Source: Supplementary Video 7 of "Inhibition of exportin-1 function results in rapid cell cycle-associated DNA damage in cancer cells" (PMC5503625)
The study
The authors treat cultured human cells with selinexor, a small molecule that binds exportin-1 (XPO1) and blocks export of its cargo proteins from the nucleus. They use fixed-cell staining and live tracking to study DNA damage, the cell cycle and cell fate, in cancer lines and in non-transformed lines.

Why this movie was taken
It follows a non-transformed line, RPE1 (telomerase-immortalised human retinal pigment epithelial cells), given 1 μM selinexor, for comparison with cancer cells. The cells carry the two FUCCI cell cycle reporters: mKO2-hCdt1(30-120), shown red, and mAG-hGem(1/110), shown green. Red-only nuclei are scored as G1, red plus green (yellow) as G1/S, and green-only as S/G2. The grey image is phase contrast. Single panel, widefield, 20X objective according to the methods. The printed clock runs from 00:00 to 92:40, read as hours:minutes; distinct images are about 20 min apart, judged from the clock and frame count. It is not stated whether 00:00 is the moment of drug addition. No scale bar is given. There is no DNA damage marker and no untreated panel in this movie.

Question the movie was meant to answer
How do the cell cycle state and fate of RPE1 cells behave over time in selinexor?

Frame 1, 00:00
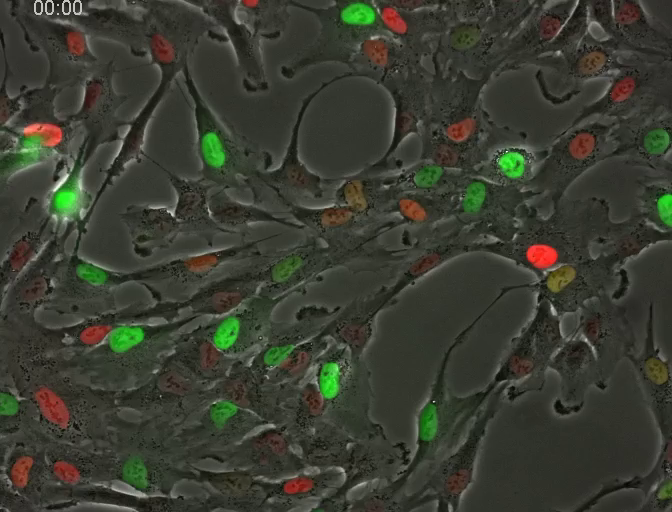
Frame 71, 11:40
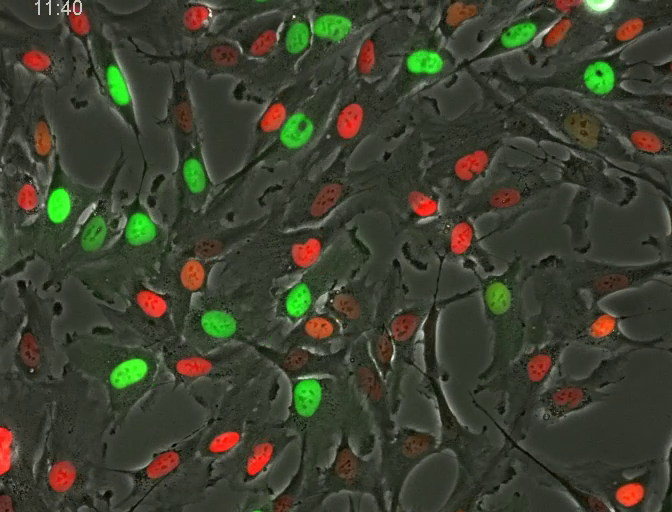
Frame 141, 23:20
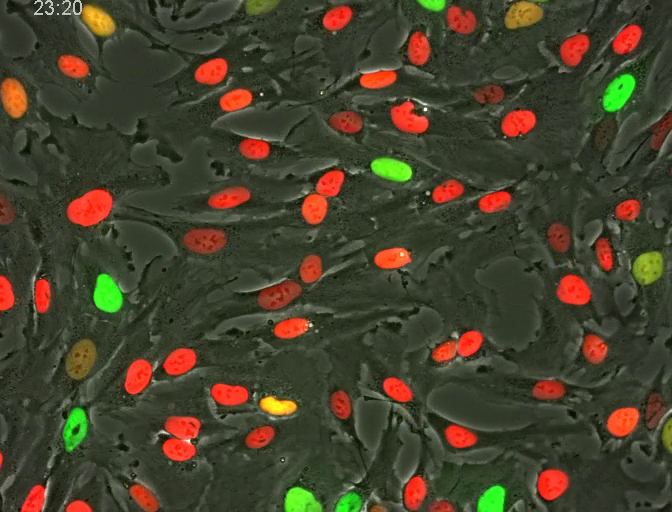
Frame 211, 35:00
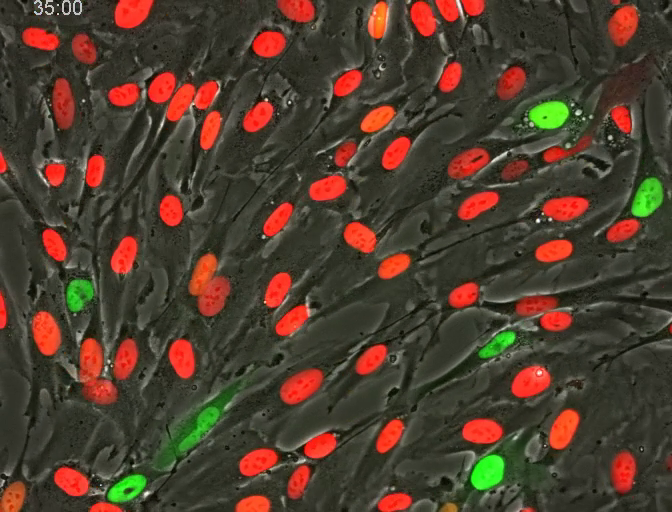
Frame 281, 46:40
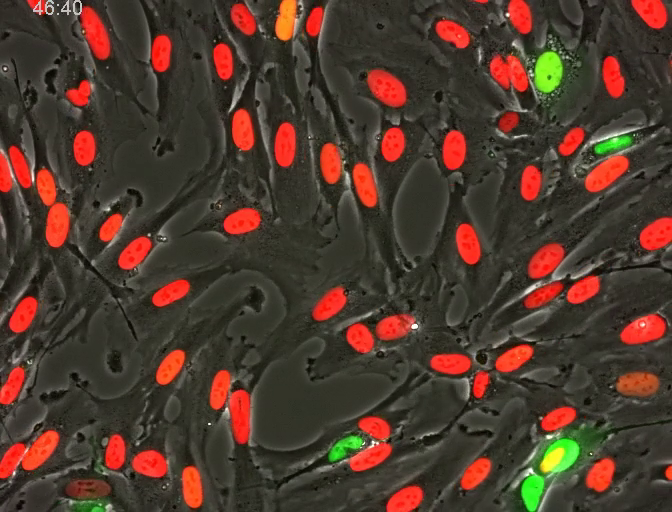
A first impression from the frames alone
Geminin-positive cells become Cdt1-positive without dividing. Seen: several flat, single nuclei go from geminin to double-positive to Cdt1 with no rounding or daughter pair. In two of them the signals cross near 20:20-21:20. Known: S-phase entry runs in the opposite order, and APC/C-Cdh1 can switch on in G2 of p53-competent RPE cells under DNA damage. Inferred: blocking XPO1 sends RPE1 cells from G2 into a G1-like state with replicated DNA. The scoring scheme in the background (double-positive = G1/S, red = G1) would misclassify them. These cells may also be set up for senescence or, after washout, for tetraploid re-entry.

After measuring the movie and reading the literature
Some selinexor-treated RPE1 nuclei revert without dividing
In one movie of human RPE1 cells in the nuclear-export blocker selinexor, eight tracked nuclei lost the S/G2 marker over hours and gained the G1 marker without rounding up or dividing, but their DNA content and the cause were not tested.

Eight tracked RPE1 nuclei in this selinexor movie lose geminin over hours and become Cdt1-dominant while staying single and flat. Whether they have replicated their DNA, whether p53 and p21 drive it, and whether selinexor causes it are untested: there is no DNA stain, no p21, no knockout and no untreated movie.

The observation is confirmed. Crossings fall between about 16:40 and 29:00. The nuclei were chosen as apparent converters. In a census of all 18 green nuclei at 15:30, six crossed, one stayed green and eleven were censored, so no frequency can be stated. The clearest nucleus, Y, was red at 02:00, turned yellow then green by about 08:30, stayed green for roughly 16 h and turned red-dominant from 26:30, undivided. For Y, a simple G1/S reading is excluded. Three divisions in the same field serve as positive control: rounding, two daughters and geminin gone within about 10-20 min of anaphase. Converters took 1.8-4.8 h where measurable. Cells still divided until about 20 h; no rounding was detected from frame 123 to 243.

Evidence against a uniform G2 origin: S and U are dim in geminin, shrink, and end no larger than ordinary red nuclei; the other six lie within the upper range of red nuclei, which enlarge with time. P, V and W were already part red when first tracked, and Q ends orange. An aborted S phase is therefore possible for some.

The best explanation is interphase APC/C-Cdh1 activation after p53-p21 induction. In RPE1 FUCCI cells, nutlin-3A gives G2-to-G1 collapse without damage, with slow geminin loss and tetraploid DNA. Selinexor is described as trapping p53 and p21 in nuclei. This fits better than the reader's DNA-damage analogy, because the source text and legend report no strong foci in RPE1 (image not opened).

I did not find the reversal in the source paper. It describes G1 arrest and plots static classes (Supplementary Fig. 6). Reverting cells could be scored as "G1/S", but the movie itself shows no yellow peak near 24 h, so misassignment there is only possible. The same laboratory's HT-1080 study saw 98% of S/G2-treated cells enter mitosis.

The phenomenon is known; what remains new is this selinexor/RPE1 instance. A remembered leptomycin B precedent was not found. The decisive test is tracking followed by DNA and p21 staining, with vehicle and p53- or p21-null RPE1.

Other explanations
1. Tracking swap. For: gaps in U, Q and Z. Against: smooth opposite-going curves at 10 min sampling and filmstrips. ~2%.

2. Unseen mitosis. Against: no rounding, no halving, loss over hours. ~1%.

3. Ordinary G1/S entry. Against: the direction is green to red in all eight; Y shows entry and then reversal. For P, V and W the earlier red-free state was not traced. ~1%.

4. S-phase abort with partly replicated DNA. For: S and U are dim in geminin, shrink and end at ordinary size; selinexor slows S phase in HT-1080; <10% of HT-1080 cells revert after S/G2 entry under a CDK4/6 inhibitor. Against: long green periods in Y, Q and Z. ~30%; likely a mixture.

5. Reporter-only change: loss of SCF-Skp2 activity lets Cdt1 rise, as the authors infer in mitotic arrest. Does not explain geminin loss. ~5%.

6. Light or culture stress rather than drug. For: no untreated movie; median red intensity rises in the whole field. Against: the authors report control conditions in each experiment, though no RPE1 FUCCI control movie is supplied. ~20% as trigger.

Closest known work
- Nearest: PMC12316910 (EMBO J 2025; opened, passages). RPE1 FUCCI: NCS damage gives 98% G2-to-G1 collapse without mitosis, p53/p21-dependent; nutlin-3A without damage gives >80% collapse to tetraploid G1 with slow geminin loss. Same line, reporter order and slow loss. Differs: trigger; they measured DNA content and genetics. Left as new: eight nuclei doing this in selinexor.

- PMC4585873 (Sci Rep 2015, same laboratory; opened). HT-1080 FUCCI in selinexor: 98% of S/G2-treated cells enter mitosis, none arrest. Reversion reported only under a CDK4/6 inhibitor. Differs: line and fate.

- PMC5418196 (Aging Cell 2017, research paper; opened, passages). G2 exit through p21, nuclear cyclin B1 and APC/C-Cdh1 after DNA damage.

- PMC7619399 (abstract only). p53/p21-assisted mitotic bypass under cyclin E stress.

- PMC11039474 (search result only). KPT-330 activates p53-p21 and p27 in lymphoma cells.

- Lead from memory, not found or opened: older leptomycin B work in fibroblasts describing G1/G2 arrest and tetraploid cells after washout. If correct it is direct XPO1 precedent. Searches in checks did not return it.

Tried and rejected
- First automatic tracker: fragmentary; not used for numbers.
- Greedy follower: merged different nuclei into one path; discarded. Anchored optimal-path tracking with filmstrips replaced it.
- Phase correlation for drift: failed in some frames; nucleus-based drift used.
- Fate fractions: not possible, 11 of 18 censored.
- Nuclear area as a ploidy test: not decisive and partly against (S, U).
- Linking the 24 h yellow peak of Supplementary Fig. 6 to the movie: not supported by the movie count.
- Opened HT-1080 movies as controls: uninformative.
- Later re-entry or senescence of converters: not tested.

